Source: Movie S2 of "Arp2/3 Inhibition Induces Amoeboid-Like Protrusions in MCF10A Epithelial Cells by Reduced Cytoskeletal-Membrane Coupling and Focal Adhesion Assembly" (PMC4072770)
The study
The authors reduce the activity of Arp2/3, a complex that assembles branched actin, in the human breast epithelial line MCF10A, using the drug CK-869 or siRNA against Arp3, and test what this does to migration, adhesion and protrusion of the cell edge.

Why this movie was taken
It is part of the cell spreading assay. Cells were treated in suspension, then plated on glass coverslips coated with fibronectin (5 µg/ml) and filmed as they attached and spread. Two panels side by side: left, labelled Wildtype, untreated cells; right, cells in 50 µM CK-869. Phase contrast, with no fluorescent marker, so grey levels do not report any particular protein. The printed clock is in hr:min and runs from 00:00 to 09:50; with 119 frames this is about 5 min per frame. Scale bar 100 µm.

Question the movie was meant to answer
How do newly plated cells attach to fibronectin and change their shape and spread area over time, and does this differ, or not, between untreated cells and cells in CK-869?

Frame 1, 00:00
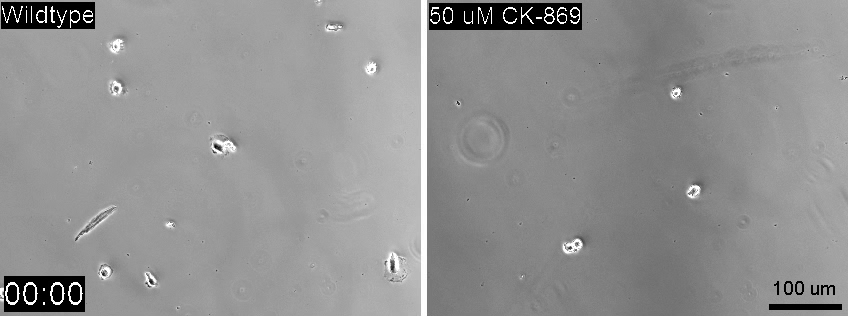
These MCF10A breast epithelial cells, plated from suspension, must rebuild their adhesions and flatten. Normally, integrins bind the fibronectin coat, cluster and signal through Rac to the WAVE complex, which activates Arp2/3. Arp2/3 nucleates branched actin that pushes out a broad, thin lamellipodium, while new adhesions beneath it hold the gained area against membrane tension and myosin contraction. CK-869 blocks Arp2/3 activation, so the experiment asks whether cells can still spread using other actin, such as formin-built filaments and bundles, or blebs, and whether they do so at the same rate and into the same shape. In mouse fibroblasts lacking Arp3, cells still spread, by filopodia (PMC7882613).

At this first time point most cells in both panels are still compact and rounded, their thick bodies giving bright phase halos, so little contact area has been built. Untreated cells are already mixed: one near the lower right corner has a thin skirt around its tall body, probably an early lamella. The slender, coarse-textured rod at lower left has no flat margin and is probably debris rather than a spread cell. The three CK-869 objects, two single cells and a touching pair, show no flat margin; the close-up confirms this for the pair. That could reflect the drug, but with so few cells it could equally reflect later settling, and firm attachment cannot be judged from one frame.

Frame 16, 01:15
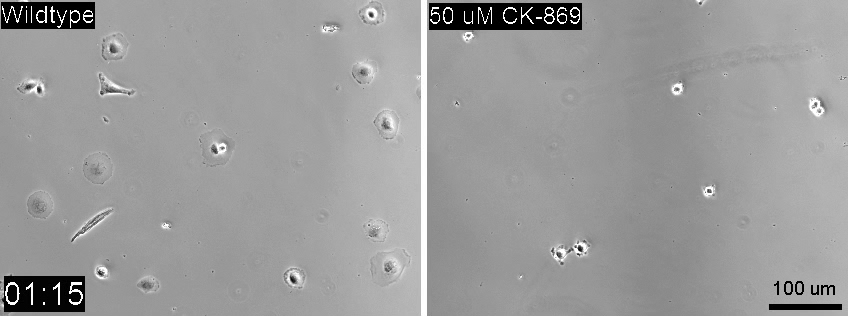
Untreated cells now convert contact with fibronectin into spread area quickly. One that landed after filming began was a flat disc with a thin, even margin by 00:25, and a neighbour followed by 00:40. Such all-round expansion fits branched actin pushing a lamellipodium outward while new integrin adhesions hold each gain. The response varies: the central cell widens its skirt gradually, one cell pulls into a three-armed shape, and a few stay compact.

CK-869 cells are still small and tall after 75 minutes, including those present from the start, which weakens my later-settling explanation. Their edges carry small rounded knobs that change between time points, probably blebs driven by cortical contraction, though 5-minute sampling cannot resolve a bleb cycle. These add no lasting flat area. Several cells shift, and some appear then vanish, suggesting weak anchorage, while one holds its place. Delay, permanent block and general drug toxicity remain possible.

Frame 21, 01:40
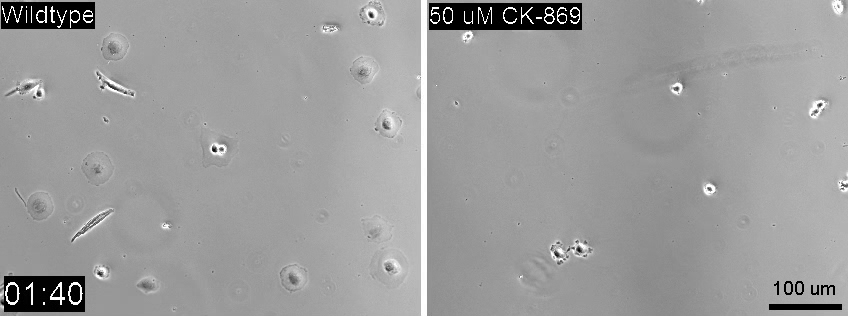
Untreated cells are moving from fast area gain to flattening and edge remodelling. The two early discs change little in width over 25 minutes, so protrusion is probably nearing balance with membrane tension and myosin pull. Slower cells catch up: one near the bottom and others higher up lose much of their bright halo as their bodies sink into the lamella. The central cell's margin becomes cornered, with inward-curving sides, as expected if contraction pulls between stronger adhesion sites. The three-armed cell loses an arm and narrows to a bent spindle by 01:35–01:40, so attachment need not lead to a stable disc. The thin rod beside one disc appears whole at 01:30 and then stays fixed; it is probably settled debris.

CK-869 cells remain compact and knobbly. The touching pair on the right changes outline, so their cortex is probably active, but none builds a flat margin. Delay and permanent block remain unresolved.

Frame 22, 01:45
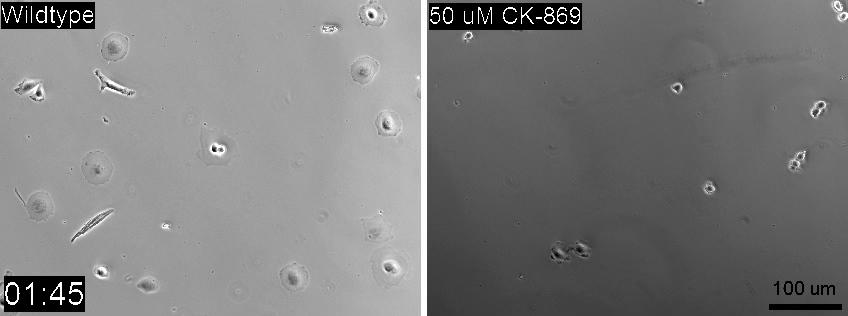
Untreated cells keep remodelling their edges while total spread area changes little. The early discs hold their width, as expected if protrusion and contraction are near balance. The bent spindle puts out a short side projection, so losing its third arm did not end its protrusive activity. At the left, a cell in a close pair pulls in its thin outward arm, probably because myosin tension overcame a weak adhesion.

The CK-869 cells remain compact. Their weaker halos are not evidence of flattening, because illumination dropped across that whole panel. The lower pair stays in place, joined by a knobbly link, while the knobs around both cells rearrange. This suggests some anchorage and an active cortex, but no lasting lamella. A doublet newly present near the right side may be the object previously at the edge; a shift of roughly 60 µm in five minutes would be drift, not crawling, and would imply weak attachment.

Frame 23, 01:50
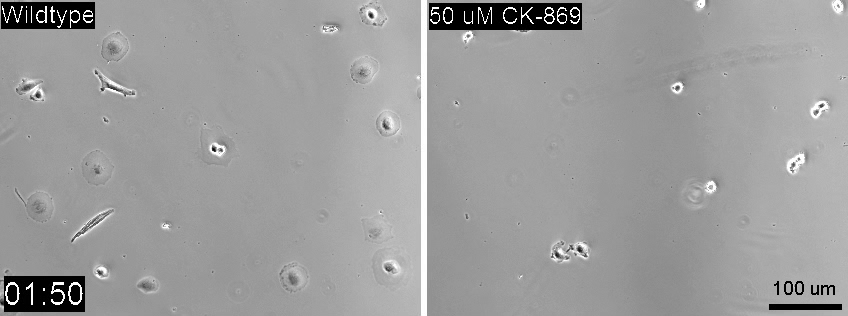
The restored illumination shows that the CK-869 cells have not flattened. Strong halos return around their compact bodies, confirming that the weak halos at 01:45 were optical. The lower pair stays in place and keeps its thin, knobbly link. The knobs around both cells rearrange, and the left cell now has a more distinct curled projection, but no thin sheet fills the gaps. An active cortex and some anchorage without lasting lamellar growth fit impaired branched-actin assembly, although general toxicity could look similar. The two doublets on the right barely move, so the newer one has probably settled, at least loosely. The blurred rings beside the nearby single cell are probably something out of focus, not a lamella.

Untreated cells keep their flat area while reshaping its edge. The early disc at left and the one near the top become more angular, as the central cell did earlier, probably as myosin tension draws the edge between stronger adhesions. The bent spindle's side projection has not grown into a broad lamella.

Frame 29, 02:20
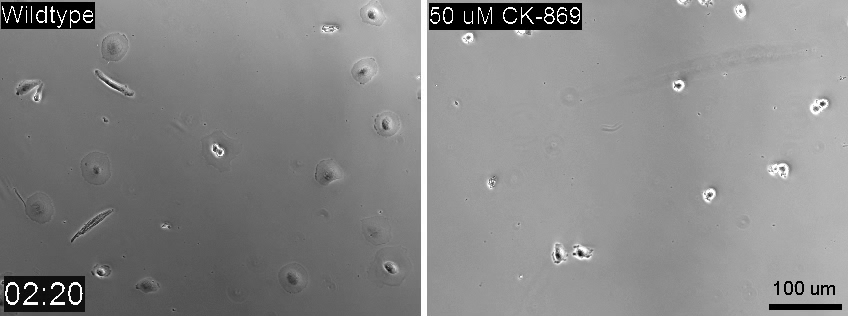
A newly landed untreated cell gives the clearest spreading timeline so far. It is compact with a bright halo when it appears at 01:55, has a thin skirt all round by 02:00, and is a broad, low disc by 02:10. It then becomes lopsided and cornered. This fits rapid lamellipodial growth followed by myosin pulling between adhesions. The central cell's corners extend and retract with little net gain, while the early left disc smooths, so its angularity was reversible. The bent spindle withdraws its side projection by 02:10. The compact cell near the bottom left gains an uneven margin before the panel darkens at 02:20.

CK-869 cells present throughout these 30 minutes still build no lamella, so settling time alone cannot explain the difference. The lower pair loses its link around 02:00–02:05 but stays in place, still changing outline, probably through cortical contraction. The lower right doublet rearranges and shifts roughly 25 µm, so its anchorage is weaker than I suggested. Delay, lasting block and toxicity remain possible.

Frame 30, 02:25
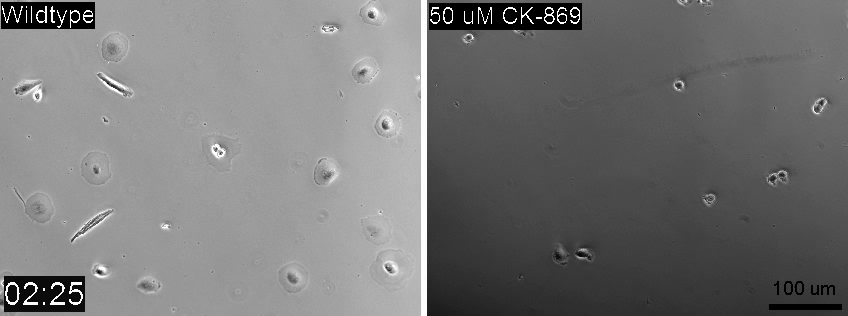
Untreated cells are redistributing protrusion around edges they have already spread, rather than gaining much area. The central cell flattens its upper peak into a straighter side, extends toward an upper right corner and keeps an inward curve below it. This fits local lamellipodial extension beside regions where myosin tension pulls the edge taut between adhesions. Its two-lobed body stays tall and bright, so a wide lamella can form before the body flattens; whether the lobes belong to one cell is unclear. The early left disc gets a straighter, slightly indented side, while the compact cell near the bottom left shows no clear further spreading. The bent spindle holds its shape.

CK-869 cells still show no broad lamella, although dimmer illumination makes thin margins harder to judge and halo loss uninformative. The upper right doublet becomes a compact oval, and the lower right doublet turns slightly. Movement of a few micrometres there, while the lower pair stays put, suggests anchorage differs between cells.

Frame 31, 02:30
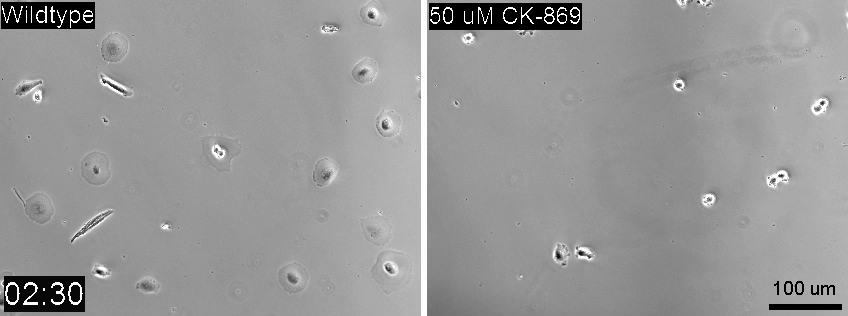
The CK-869 cells remain in a tall, contracted state after 2.5 hours. With normal illumination back, strong halos surround their compact bodies and no flat margin appears in the gaps between them, so the dim frames were not hiding a broad lamella. The lower right doublet and the single cell beside it hold position over these five minutes, suggesting at least loose anchorage, yet that contact is not being turned into spread area. Small knobs persist at several edges, and the right cell of the lower pair changes outline slightly, probably through cortical contraction; lighting makes finer comparisons unsafe. The upper right doublet again looks two-lobed, so its "compact oval" at 02:25 was probably not a lasting compaction.

Untreated cells keep their wide lamellae with only slight edge changes, consistent with protrusion and contraction near balance. The central cell keeps its cornered margin and tall two-lobed body. Delay, lasting block and toxicity remain unresolved.

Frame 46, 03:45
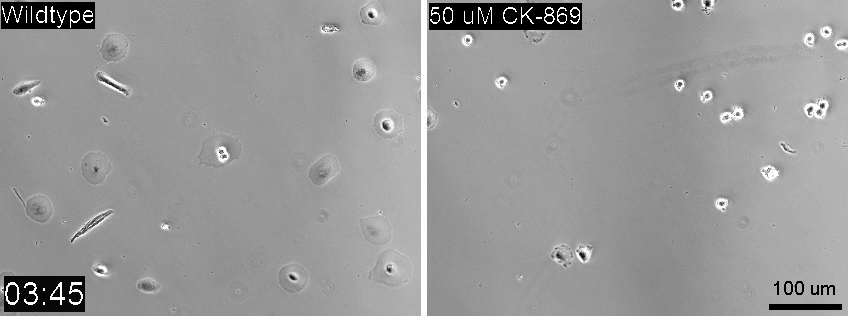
Fresh CK-869 arrivals now show that the drug does not abolish lamella formation. One appears at the panel's left edge at 03:20 as a bright, tall body, has a beaded skirt by 03:30 and by 03:35 is a thin half-disc with an almost smooth rim, though the panel edge hides the rest of it. About 15 minutes from arrival matches the untreated newcomer, so this cell probably keeps some branched-actin assembly or uses another protrusion machinery; in other work CK-869 does not inhibit Arp2/3 complexes containing Arp3B (PMC11316031).

Cells with longer contact differ. The left cell of the lower pair loses its halo and becomes a low, beaded body about 30 µm wide, a partial flattening, while its partner and most others stay tall. Rounded newcomers cluster too: one touches the upper right doublet by 03:05 and the three are tightly grouped by 03:45. The lower right doublet looks like one knobbly body by 03:20, through adhesion or overlap; loosely held cells could meet by drift.

Untreated cells keep remodelling. The oval cell right of centre loses its bright halo as its body flattens, while the central cell shifts its lamella toward its lower left. The upper right disc pulls in its corners and becomes rounder.

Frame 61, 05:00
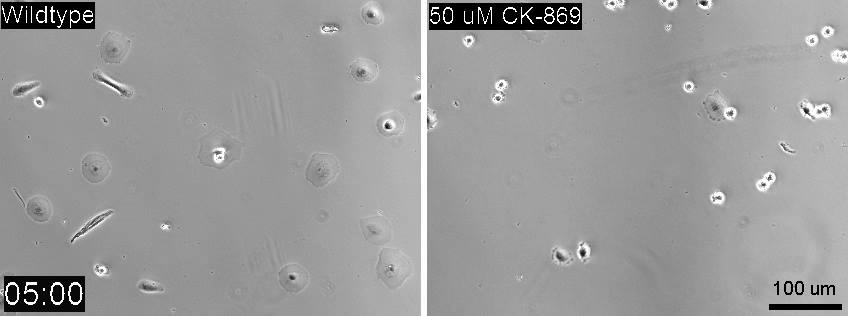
Another CK-869 newcomer converts contact with fibronectin into broad spread area, so spreading under the drug is not confined to one exceptional cell. It and the neighbour that stays round come together from cells that first appear between 03:30 and 03:45. It is compact at 04:10, partly flattened at 04:20 and, by 04:35, a thin disc about 40 µm wide, which then mostly persists. Flattening therefore starts no more than about 45 minutes after arrival, and once started it is nearly as fast as in the untreated newcomer. The round neighbour has had similar contact time, so cells differ in whether they can start a lamella, not only in how long they wait. Its ragged, knobbly margin suggests uneven protrusion, perhaps from residual Arp2/3 activity or other actin assembly.

The cell half hidden by the panel label also carries a broad, smooth-edged lamella by 04:05. General toxicity becomes less likely for such cells, but most others remain compact. One in the three-cell cluster becomes irregular and elongated, and the left cell of the lower pair stays low and beaded without a broad lamella. The lower right doublet resolves into two bodies again, so its apparent merging was probably overlap.

Untreated cells continue remodelling: the oval cell right of centre becomes a broad polygon, and the short rod-like cell at upper left flares at both ends, consistent with renewed local protrusion.

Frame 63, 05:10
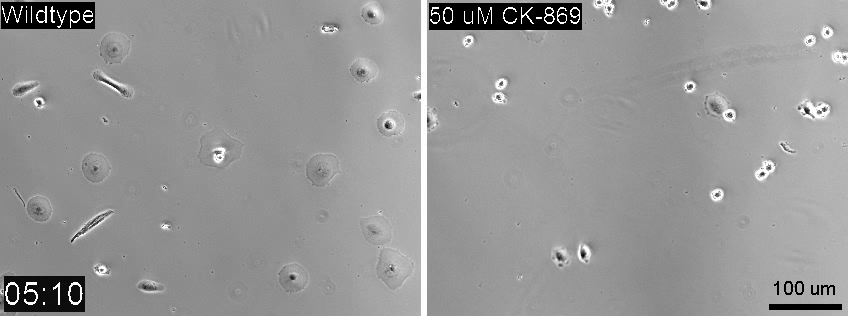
The CK-869 cell that spread earlier is holding its area, so its adhesions can sustain a lamella even though most neighbours cannot start one. It stays about as wide and in the same place over these 10 minutes while its peaked upper edge rounds off. Its margin keeps a row of small knobs with shallow bays between them, suggesting that protrusion and retraction act in short segments rather than as one smooth lamellipodium. The round cell touching it does not flatten, so contact with a spread cell is not enough to trigger spreading.

The lower right doublet swings one way, then back, and moves about 15 µm while the spread cell stays fixed, so drift of a weakly anchored pair is more likely than crawling. The right cell of the lower pair becomes smoother and pointed at both ends without gaining flat area, probably through cortical contraction.

Untreated cells mostly hold their area; the polygonal cell right of centre extends a sharp corner by 05:05 and keeps it, consistent with local protrusion held by adhesion.

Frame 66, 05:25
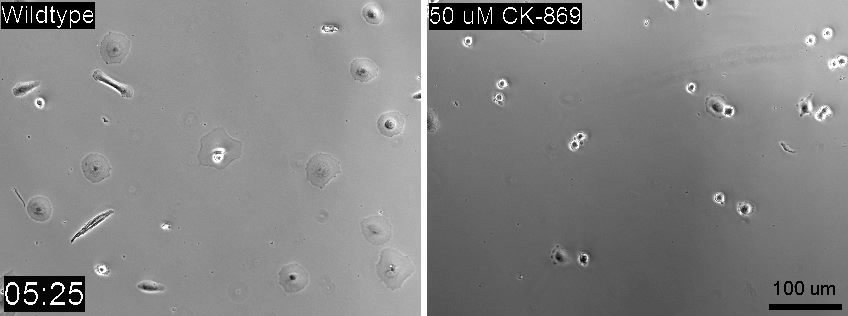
CK-869 cells now diverge: one lands, one begins to retract and others lose contact. The cell that had spread beside a round neighbour thickens; its halo roughly doubles by 05:15 under normal light and its flat area shrinks to about 35 µm across, so its adhesions are not holding the lamella against contraction. A new cell, absent at 05:20, appears at lower right at 05:25 with a short knobbly fringe already round its tall body.

The left cell of the lower pair stays a low body about 30 µm across, its outer edge beaded with knobs. Knobs that rearrange but persist around a thin rim suggest blebs or short, uncoordinated protrusions stabilised locally by adhesions. Its neighbour shortens from a pointed spindle to a bright ball by 05:15, probably as cortical tension outpulls weak adhesions.

The lower right doublet shifts about 20 µm by 05:15, then disappears. A similar doublet appears roughly 250 µm away at 05:20; if it is the same pair, it detached and drifted, far too fast for crawling. The left member of the right-hand cluster becomes angular and lower, perhaps pulling between new attachments.

Untreated cells largely hold their spread area, consistent with established adhesions.

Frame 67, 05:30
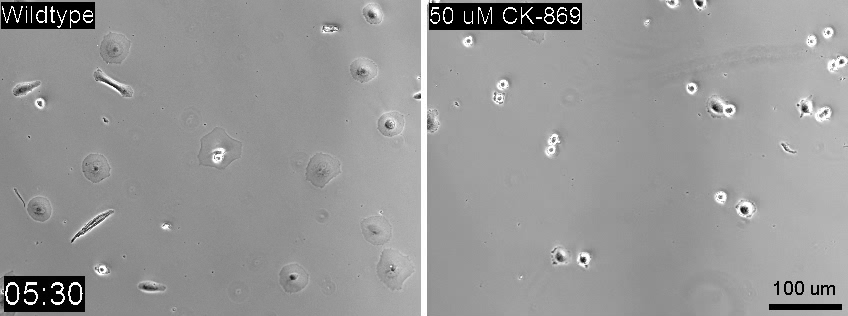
The CK-869 cell that landed at lower right by 05:25 starts to build spread area at once, while a floating pair shows how little contact other cells have secured. In five minutes the newcomer's beaded fringe widens from about 25 to 29 µm all round its tall, bright body, as expected if short protrusions are catching on new adhesions. The disc that spread earlier does the reverse: it is now about 30 µm across with a strong halo, so part of its lamella has been lost.

The left cell of the lower pair keeps its partial foothold, in place and at a similar width of about 25–30 µm. The knobs along its outer edge now include a short curved ridge, probably as blebs or small protrusions join or are replaced without becoming a smooth lamella. Its brighter halo mostly reflects restored lighting. Its neighbour stays a compact ball with a small knob, consistent with a contracted cortex.

The two-cell pair that appeared at 05:20 moves another 35 µm or so and swings more upright while the lower pair stays put. This supports loose drift, though its identity with the lost doublet remains unproven. Untreated cells show no clear change.

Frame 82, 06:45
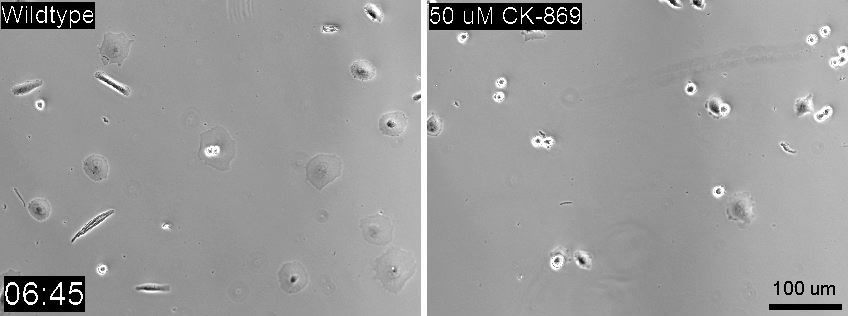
The CK-869 cell that landed at lower right completes a broad lamella within about 40 minutes of arrival, so its spreading is only moderately slow and was not waiting for hours. Its beaded skirt widens through 05:40, its halo is almost gone by 06:00 and by 06:05 it is a thin disc about 40 µm wide, which it keeps; the older neighbour beside it stays round. Its ragged edge suggests locally uneven protrusion, perhaps from residual branched actin.

A cell of the far-right cluster, in place since about 03:10, flattens into a low, spiked polygon about 30 µm across by 06:05, so delayed spreading also occurs. The first spreader remains drawn in, about 30 µm across with a strong halo. In the lower pair the right cell re-extends from a ball into a pointed oval, so its rounding was reversible. Its left partner flattens further until, at 06:40, a bright round body lies partly beside its low, dark body, which points to another cell landing on it. The floating pair tumbles but moves only about 15 µm overall, so it is probably loosely tethered.

Untreated cells mostly keep their area, but the two early discs at left lose about a sixth of theirs. The bent spindle straightens, while the bottom cell lengthens into a thin rod, probably as tension aligns it between end adhesions.

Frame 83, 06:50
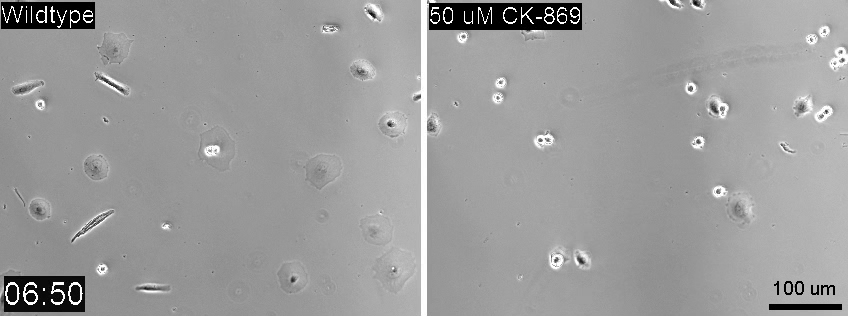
CK-869 cells are still arriving almost seven hours into the film, so the clock overstates contact time for some of the compact cells. A single tall, knobbly cell with no flat margin appears in the open area left of the broad lower-right disc. It was absent at 06:45, so it probably settled or drifted in; its roundness cannot yet be blamed on the drug.

The lower pair's left member still shows a round, bright body beside a low, uneven margin, and both keep their positions, as expected for a landed cell resting on a spread one. Its partner holds its pointed oval. The tethered pair hardly moves, though its lobes overlap more and its upper projection shortens. The low, flattened cell at far right keeps its area and its upper spike, which shortens slightly, probably as tension pulls on that attachment. The broad lower-right disc persists.

Among untreated cells, the polygonal cell right of centre keeps its pointed lower corner and puts out a small corner on its left, so local protrusion continues without much area gain.

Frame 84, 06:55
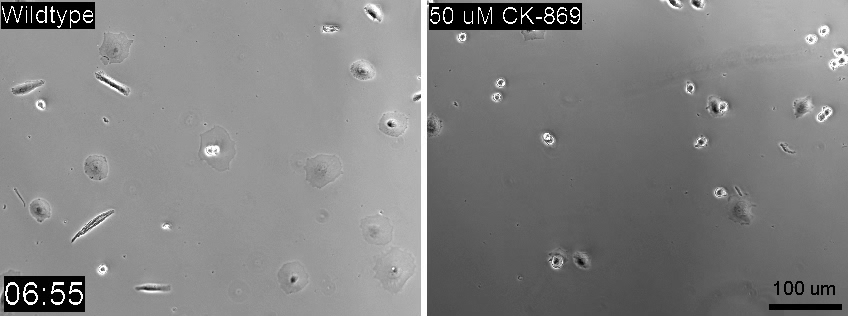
The CK-869 cells still split into a few that hold adherent area and many with only loose contact. The tethered pair draws into one oval about 20 µm long, with a small bright lobe inside its outline, while its centre moves only about 6 µm. Rotation that stacks one cell over the other explains this better than fusion or spreading, and fits a pair swinging about a weak attachment, although loss of one cell cannot be excluded.

In the lower pair, the left member keeps its round body beside a low margin with small knobs, so some foothold survives whether that body is a landed cell or a partial rounding. Its partner keeps its place and oval outline; dimmer light in this panel makes its weaker halo unreliable as evidence of flattening. The broad lower-right cell persists. Two short parallel rods newly at its upper edge are probably debris, since they look unlike its ragged margin.

Untreated cells hold their spread shapes, consistent with stable adhesions.

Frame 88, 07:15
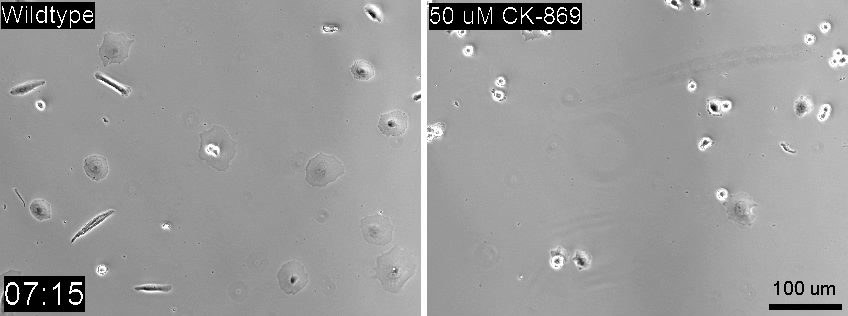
The loosely tethered CK-869 pair finally loses its hold, which shows that hours of fibronectin contact have not secured it. It opens into side-by-side lobes at 07:00, stacks up at 07:05, stands upright as two distinct bodies at 07:10 and is gone by 07:15. The reopening confirms that its earlier oval was rotation and overlap, with no cell lost. A bright, lobed body then covers the low cell at the left edge. It may be the same pair, about 150 µm away, but identity is unproven. At upper left, the lower of two small cells turns from round to irregular with small projections.

The lower pair withstands this interval. Its right cell changes from a pointed oval into a broader, lower body with a knobbly edge, probably through short local protrusions or blebs beside adhesions. The left keeps a round body beside a ragged low margin, still favouring a landed cell over full rounding. On the right, the lower-right spreader keeps its area and the far-right cell rounds off its spikes into a low disc about 30 µm across. The first spreader does not hold: it is a small, strongly haloed body with a beaded rim beside its round neighbour. Untreated cells largely hold their area, as expected for stronger adhesion in spread cells.

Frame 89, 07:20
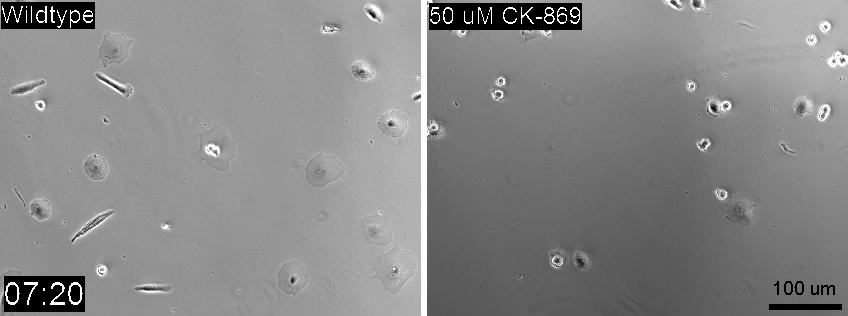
The CK-869 cells keep the footholds they have without gaining area. In the lower pair, the right cell's knobbly, lobed edge smooths into a pointed oval of similar size, so its protrusions at 07:15 were short-lived. Cortical tension probably pulled them back before adhesions could stabilise them. The left member still shows a round body with a low margin around its upper side, and neither cell moves, consistent with persistent anchorage. The panel has dimmed, so their weaker halos do not show flattening.

At the left edge, the bright, lobed body no longer covers the low cell as fully, and a smaller round body remains over it. Some of the overlying material may have drifted off, as expected for loosely held cells, but dimming and the panel edge leave this uncertain. The lower-right spreader and the low far-right disc persist, while the first spreader stays small, with its round neighbour against it.

Untreated cells hold their area. The short rod-like cell at upper left carries a more rounded lower end with a faint curved rim, probably a small local protrusion beside an end adhesion.

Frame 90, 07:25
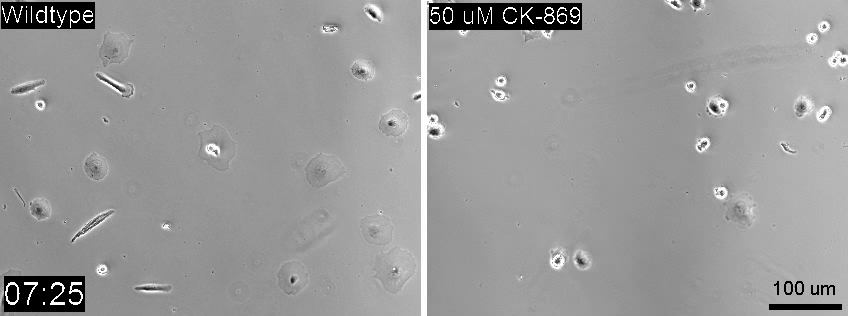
The lower CK-869 pair keeps its limited foothold without gaining area. The left member still has a round, bright body with a low, uneven margin on its upper side, and its partner remains a compact oval about as wide as before. Their stronger halos follow restored illumination, so they do not show rounding. Persistent position and size fit a few adhesions that hold the cells but do not support a broad lamella.

At upper left, the lower of two small CK-869 cells, already irregular, now points sideways at both ends while staying in place, so it is probably pulling between new attachments rather than tumbling. At the left edge, the small round body lies more beside the low cell than over it, and that cell shows a dark centre and bright halo under normal light, so it has probably drawn up. The lower-right spreader and far-right disc persist; the first spreader stays small, with its neighbour overlapping it.

Among untreated cells, the short rod-like cell's rounded lower end has a clearer curved rim, strengthening the case for a local lamellipodium there. The others largely hold their area. The faint oval near the lower right cells is probably out-of-focus floating material, not a newly spread cell.

